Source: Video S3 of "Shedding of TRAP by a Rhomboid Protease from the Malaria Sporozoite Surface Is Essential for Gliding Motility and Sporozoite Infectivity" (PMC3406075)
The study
The authors work with sporozoites of the rodent malaria parasite Plasmodium berghei, the stage injected by mosquitoes. TRAP is a transmembrane adhesin linked to the parasite's internal actin-myosin motor. They mutate its predicted rhomboid-protease cleavage site and test what this does to TRAP processing, movement and infectivity.

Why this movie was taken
It is one of three live recordings, of a recombinant control (TRAP-rWT, Video S1) and two cleavage-site mutants (TRAP-VAL, Video S2; TRAP-FFF, this one). In TRAP-FFF the motif AGGIIGG is changed to FFFIIGG. Salivary gland sporozoites in BSA/DMEM were placed in a glass-bottom dish at 37°C and filmed by laser scanning confocal microscopy. The parent parasite line expresses GFP, so green should show the sporozoite bodies, not TRAP itself. Single panel. The printed clock runs from 0 to 236 s; its text appears flipped top to bottom, so the image may be mirrored and turning direction should not be trusted. No scale bar is visible.

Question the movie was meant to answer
How, if at all, do sporozoites carrying this TRAP mutation move on glass, in pattern and speed?

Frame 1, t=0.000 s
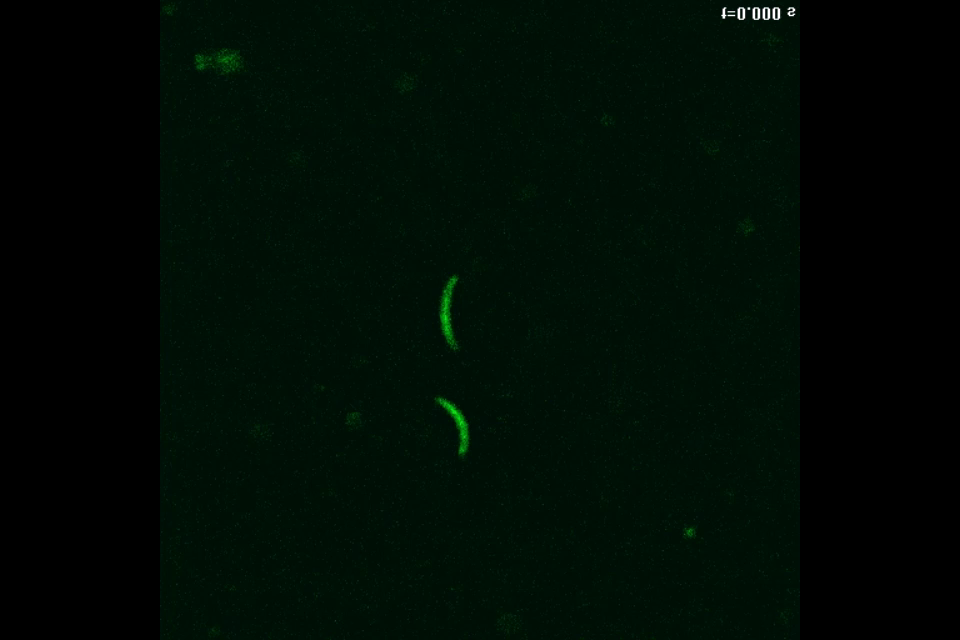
Two salivary gland sporozoites lie on the glass, apparently intact, with cytoplasmic GFP filling both slender bodies from end to end. Each keeps the crescent shape that the subpellicular microtubules and the inner membrane complex are thought to maintain. Their full lengths are in focus, so both probably lie flat on or close to the substrate, but one frame cannot show whether they are firmly attached, gliding or stalled, nor which end is apical.

In normal sporozoites, micronemes secrete TRAP at the apical end. Its extracellular domains grip the substrate while its tail couples, through linker proteins, to short actin filaments. Myosin A, anchored in the inner membrane complex, drives these rearward, so the parasite slides forward. Rhomboid cleavage within TRAP's membrane-spanning region is thought to shed the adhesin and release spent contacts. On glass, the curved wild-type body typically glides in circles at about 1–2 µm/s.

TRAP-FFF alters the predicted cleavage site. If release depends on cutting there, these parasites could stick, creep or move in stops and starts; if another protease compensates, they could circle nearly normally. GFP will report the body's displacement, not TRAP processing, so the next minutes test the motor's output rather than cleavage itself.

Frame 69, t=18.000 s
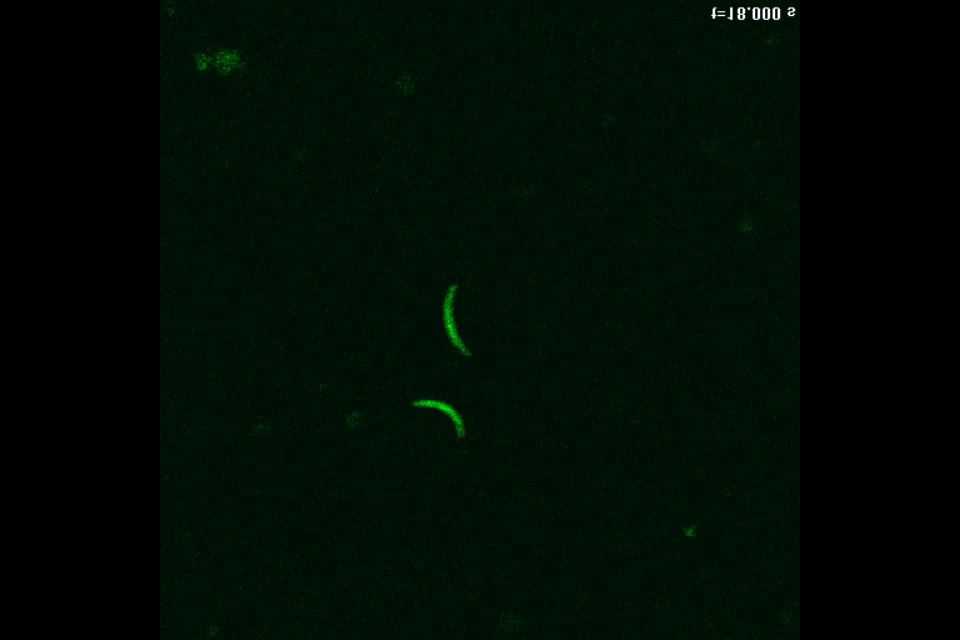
Both TRAP-FFF sporozoites are gliding slowly and unevenly, so the mutation has not abolished traction. The lower parasite advances along its own arc, its tail following the head by about a third of a body length in 18 s. Assuming a body of 10–12 µm, that is roughly 0.2 µm/s, well below the usual wild-type speed. It moves mostly between 2 and 10 s, then slows. The other barely shifts until about 14 s, then advances about a seventh of its length in 4 s, with its end nearer the neighbour leading.

Each moves along its curved axis while surrounding particles stay put, so drift or flow is unlikely. The leading ends are probably apical, since sporozoites glide apical end first. The motor probably still pulls the body forward, while adhesions that let go too slowly hold it back until force or residual cleavage frees them. Weak motor engagement could also produce this pattern, and GFP cannot distinguish the two.

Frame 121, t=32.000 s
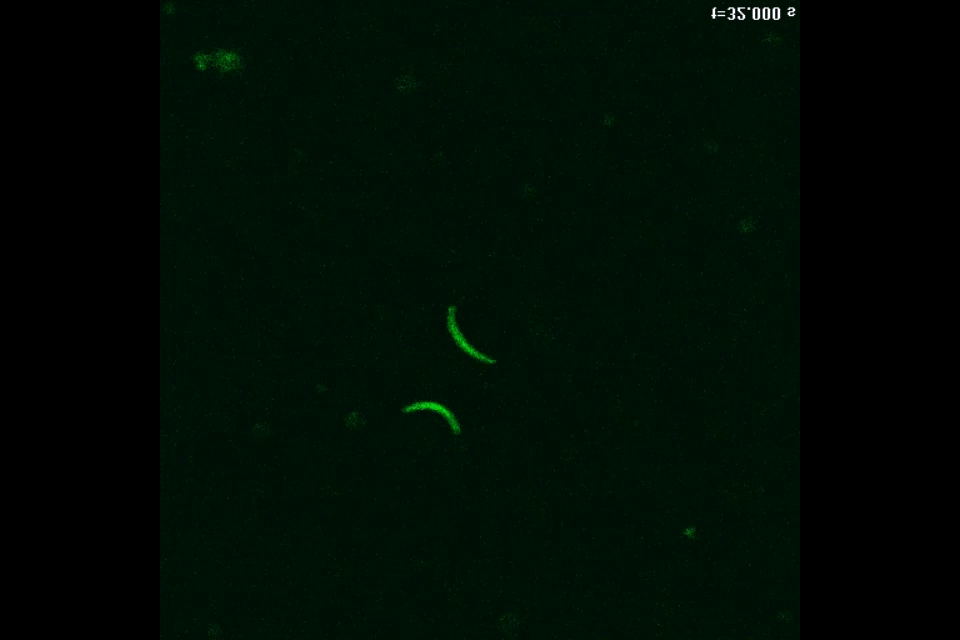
The two TRAP-FFF sporozoites have swapped pace, so each seems limited by its own cycle of grip and release rather than by a shared condition such as flow. The upper parasite now creeps almost continuously, its tail following its head along the curve by about a third of a body length in 14 s. That is about 0.25 µm/s on the same assumed length, still well below typical wild-type gliding. The lower one stays essentially stalled until about 26 s, then resumes gliding; its front advances about a fifth of a body length by 32 s, while its tail moves only about half as far.

That lag suggests the rear is still held while the motor pulls the front ahead, as expected if uncleaved TRAP disengages slowly. A slight change in body curvature or tilt could also contribute. In other studies, wild-type sporozoites show stick-slip too, so stalling alone does not prove a cleavage defect.

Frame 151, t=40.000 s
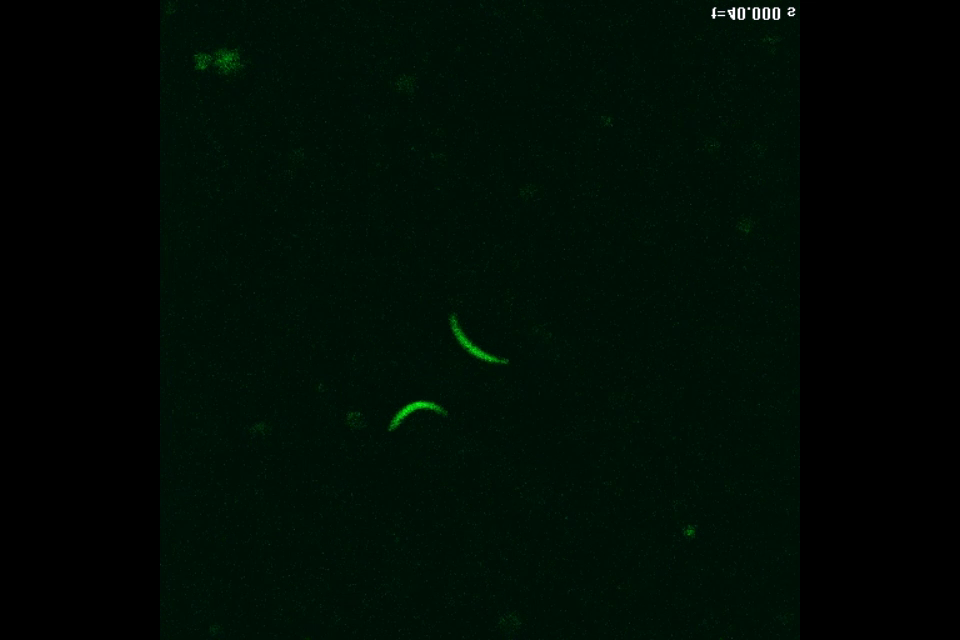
The lower TRAP-FFF sporozoite briefly glides close to wild-type speed, so the mutation has not destroyed the motor's capacity to drive the body. Between 32 and 34 s, its head and tail each advance along the arc by about a sixth of a body length, roughly 0.8–0.9 µm/s on the assumed length. The trailing end now keeps up rather than lagging, consistent with the rear hold having let go, perhaps as tension detached the retained adhesins. The parasite then slows stepwise to about 0.2–0.25 µm/s by 36–40 s, probably because resistance rebuilds or fewer contacts pull productively.

The upper sporozoite pauses during that burst, then resumes creeping along its curve; its front gains about a fifth of a body length by 40 s, its tail somewhat less. This opposite timing again argues for control within each parasite. A fast spell between slow ones favours variable release over a permanently weak motor, though fluctuating engagement remains possible.

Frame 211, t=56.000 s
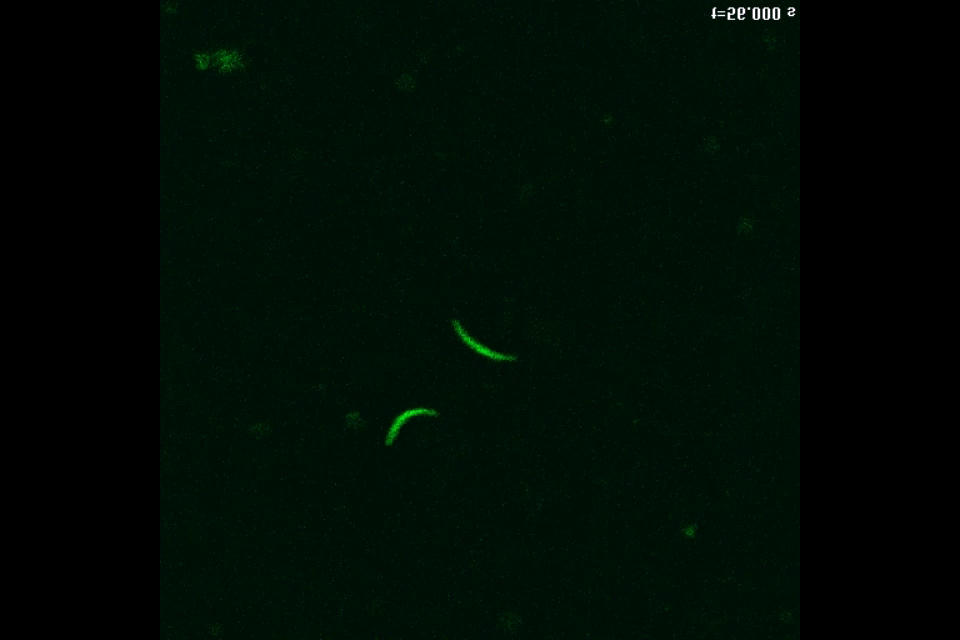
Both TRAP-FFF sporozoites now only creep, so the lower parasite's burst was brief and did not lead into sustained gliding. Over 16 s its front advances about a fifth of a body length, roughly 0.14 µm/s on the assumed length, in small steps with almost no progress from 48 to 50 s. The upper parasite covers about half that distance, most of it in the first few seconds. Its tail nearly keeps pace with its head, so no single rear anchor need be holding it. More likely, resistance is spread along the body, or few contacts transmit motor force; this interval cannot separate the two.

The lower parasite's body also ends up slightly inside its earlier arc, toward its concave side. Some contacts therefore probably slip or pivot while others hold, rather than the whole body following a fixed track. Because both parasites creep together here, the opposite timing noted earlier was not a regular alternation and is weaker evidence for independent control.

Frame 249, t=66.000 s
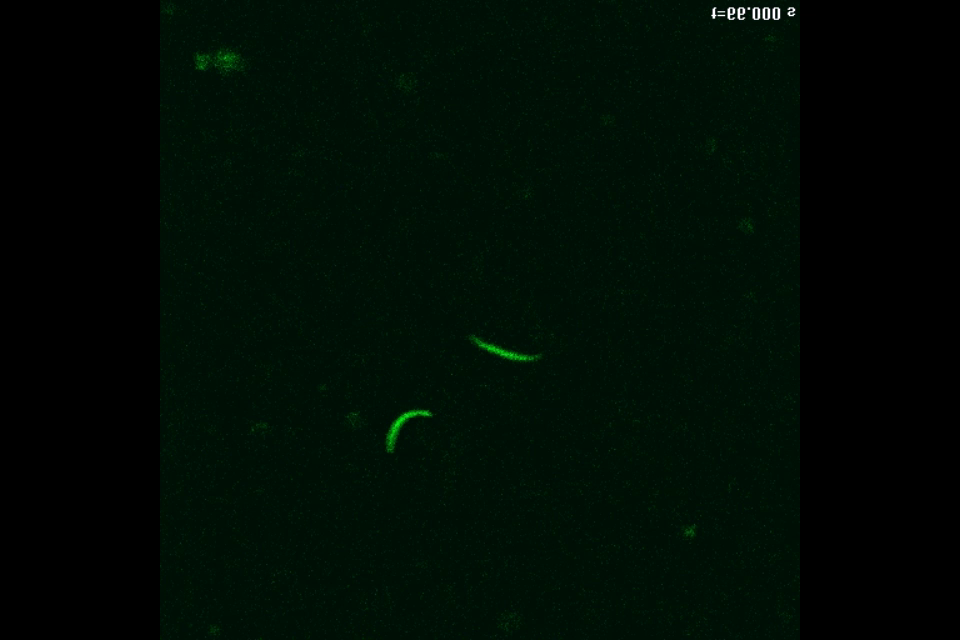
The upper TRAP-FFF sporozoite now makes its own fast run, so brief gliding near wild-type speed is not peculiar to the lower parasite. It creeps until about 62 s, then its front gains roughly a quarter of a body length in 4 s, about 0.7 µm/s on the assumed length, and fastest in the last 2 s. Its tail nearly keeps up, so the resistance probably eases along most of the body rather than at the front alone.

As it speeds up, the parasite flattens its curve and its rear cuts inside its former arc. Probably some contacts let go laterally while others keep pulling; a slight tilt out of the focal plane could add to the apparent straightening. The lower parasite creeps at about 0.1 µm/s until 64 s, then nearly stalls during this run. Accelerating without a shared trigger fits intermittent release of retained adhesin in each parasite, but renewed motor engagement would look similar.

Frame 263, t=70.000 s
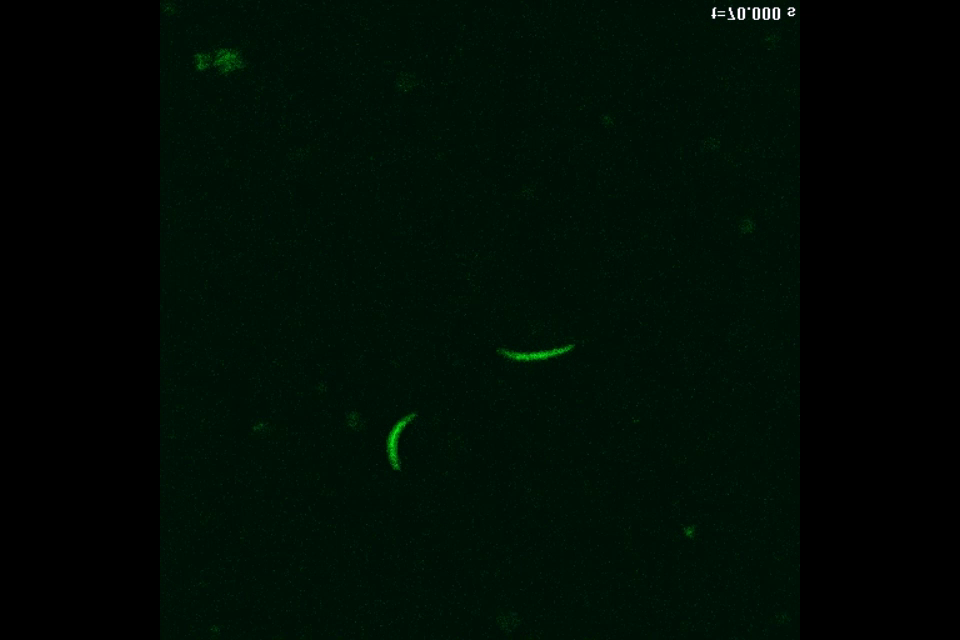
Both TRAP-FFF sporozoites now glide fast at the same time, so the mutant machinery can briefly move the body within the typical wild-type range. The upper parasite sustains its run, with head and tail both advancing about half a body length in 4 s, about 1.3 µm/s on the assumed length. Its adhesions are therefore probably forming at the front and letting go at the rear at matching rates, and the body regains its smooth curve after flattening earlier. The lower parasite leaves its stall and covers nearly a fifth of a body length in the first 2 s, then about half that in the next 2 s, its tail keeping pace.

The two travel in different directions while debris stays put, which rules out flow. Their overlapping runs may be coincidence, but they further weaken the case for independent control. Such speed requires that some contacts disengage quickly, through residual cleavage, another protease or mechanical detachment; GFP cannot say which.

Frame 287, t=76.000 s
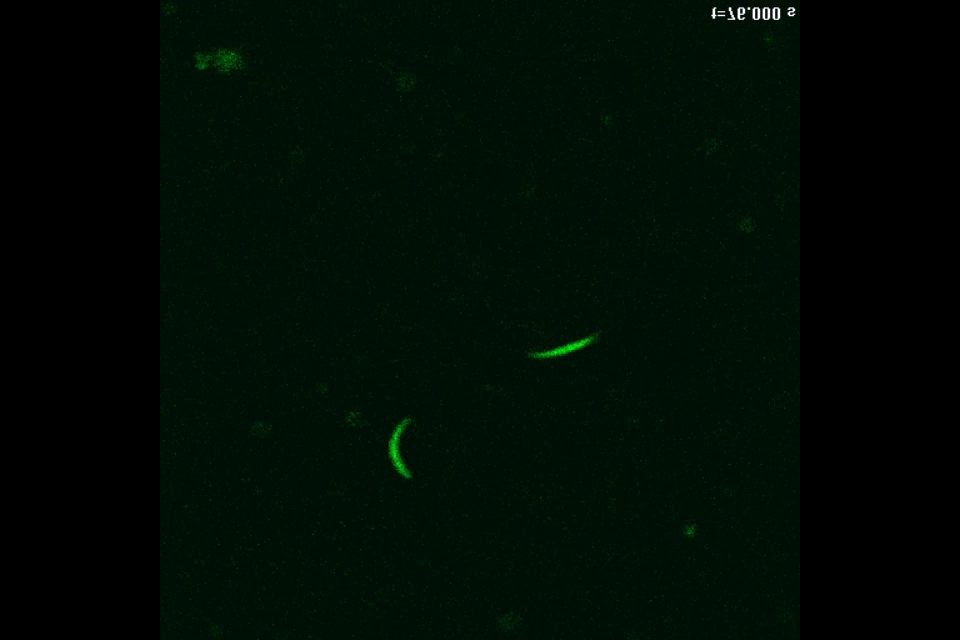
The upper TRAP-FFF sporozoite's fast run dies out, so contact release and motor traction again fall out of balance within seconds. Its front covers nearly a fifth of a body length from 70 to 72 s, about half that in the next 2 s, and almost nothing by 76 s: roughly 1, then 0.6, then 0.2 µm/s on the assumed length. The tail moves at least as far as the head, so a held rear is not an obvious brake.

As it slows, the crescent looks straighter and its tips dimmer. Its curved body is probably rolling or tilting partly out of the focal plane, which could cost it productive contacts; true straightening against front contacts is also possible. Here, lost traction explains the stall as well as retained adhesin does.

The lower parasite advances stepwise, its front gaining about a fifth of a body length in all, with a near-pause from 72 to 74 s. Its tail gains only about half as much, consistent with rear drag returning.

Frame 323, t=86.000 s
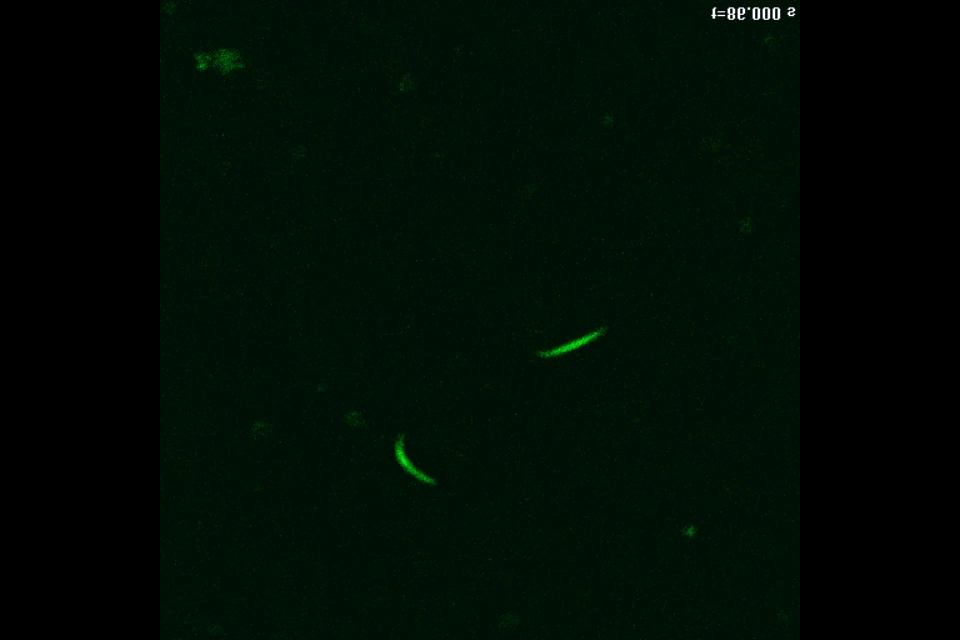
The upper TRAP-FFF sporozoite has not recovered its grip, while the lower one picks up speed, so the two are again in different phases of motion. The upper parasite creeps only about a tenth of a body length in 10 s, roughly 0.1 µm/s on the assumed length, nearly all before 82 s. It stays flattened with faint tips, which fits a body still partly rolled or tilted off the glass, with enough contact to hold it but too little to drive it. Its tail keeps up with its head, so a rear anchor again seems unlikely.

The lower parasite's front advances about a third of a body length along its arc, at roughly 0.3 µm/s until 82 s and then about 0.6 µm/s. Its tail moves somewhat less, so some rear drag probably remains, but too little to stop the motor pulling ahead. By 86 s its body has begun to straighten, much as the upper one did when it sped up; changing curvature or tilt may therefore accompany faster gliding.

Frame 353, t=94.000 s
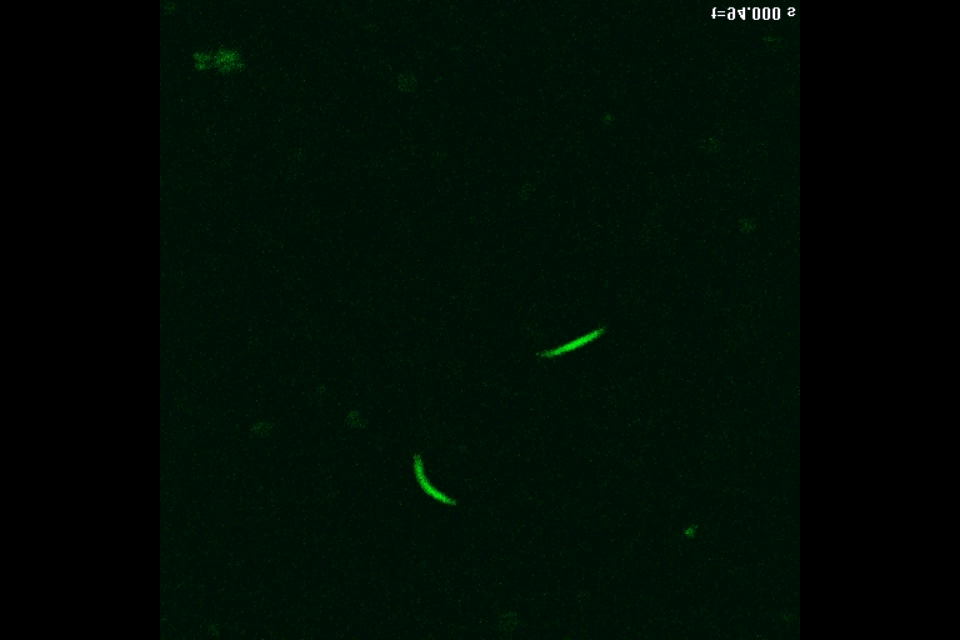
The lower TRAP-FFF sporozoite sustains its glide for 8 s, so at moderate speed it can renew and release contacts repeatedly. Its front covers nearly half a body length, slowing from roughly 0.8 to 0.5 µm/s on the assumed length, with no pause. The tail lags while the body straightens by 88 s, then keeps pace, so the brief rear hold probably gives way as the motor pulls.

Curvature then returns, first in the front half by 90 s and farther back by 94 s. New front contacts may be steering the head onto a new arc that the rear follows. The ends move slightly farther apart during straightening and both tips stay visible, favouring real bending over rolling alone, though some tilt remains possible.

The upper parasite is now stalled, flattened and faint-tipped, yet it does not drift. It must still be held somewhere; either retained adhesins or too few motor-coupled contacts could explain that.

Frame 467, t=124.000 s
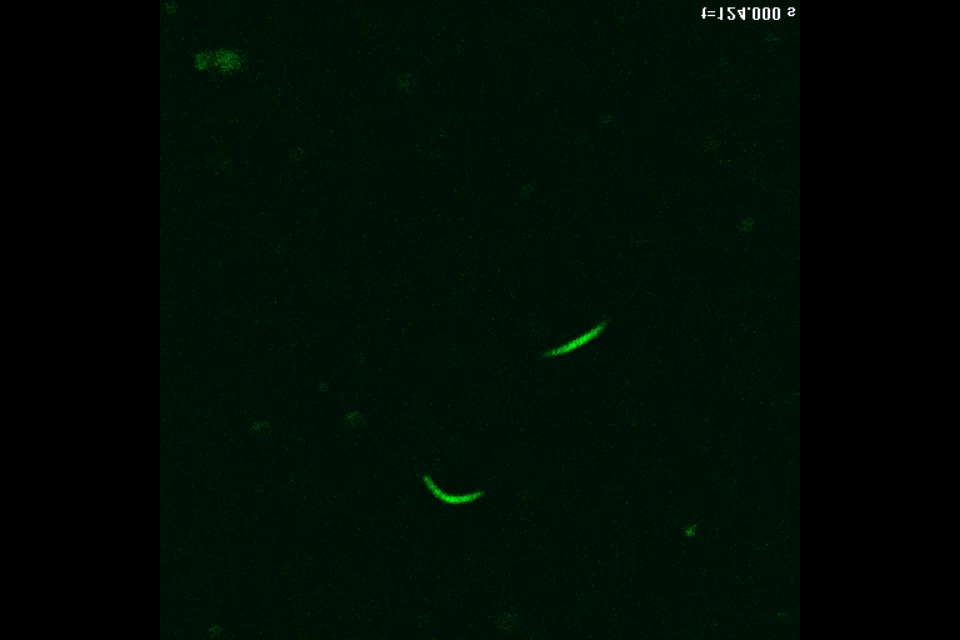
The lower TRAP-FFF sporozoite loses speed gradually and almost stops, so steady moderate gliding is not maintained either. Its front follows the curve from roughly 0.3 µm/s up to 104 s to about 0.2 µm/s by 108 s, then 0.05–0.1 µm/s afterward, on the assumed length. Nearly all of its progress, a bit over a third of a body length, therefore comes in the first 14 s. The tail keeps up at first, then gains less than the front. The body stays curved with both tips visible, so this slowdown does not need the tilting off the glass suspected for the upper parasite. It fits a build-up of adhesins that release too slowly, although falling motor engagement or fewer fresh contacts would also produce it.

The upper parasite edges forward by at most about a tenth of a body length in 30 s, turning slightly and regaining a slight curve while its tips stay faint. It probably keeps a little traction, but not enough for a new run. By the end both are almost stationary.

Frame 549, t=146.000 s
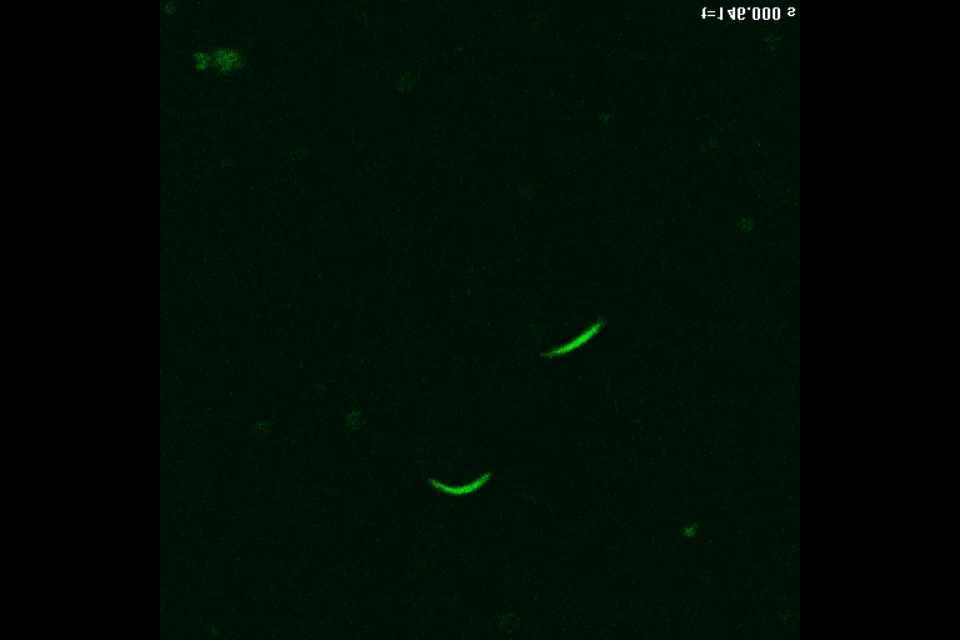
The lower TRAP-FFF sporozoite leaves its near-stall but only creeps, and it now swings around its rear more than it glides. Its front advances in small steps by a bit over a quarter of a body length in 22 s, about 0.15 µm/s on the assumed length. The tail gains less than a tenth, nearly all before 134 s, then stays put while the front keeps moving.

The body also turns roughly 20° and its middle shifts toward the concave side, instead of following the path the head has taken. Rear contacts are therefore probably holding while those under the middle slip sideways, so some motor force goes into rotation rather than travel. This fits slow rear release of uncleaved TRAP better than a general loss of traction, though uneven motor engagement along the body could do the same.

The upper parasite is essentially stationary, still faint-tipped and slightly curved, but does not drift, so it remains anchored without productive gliding.

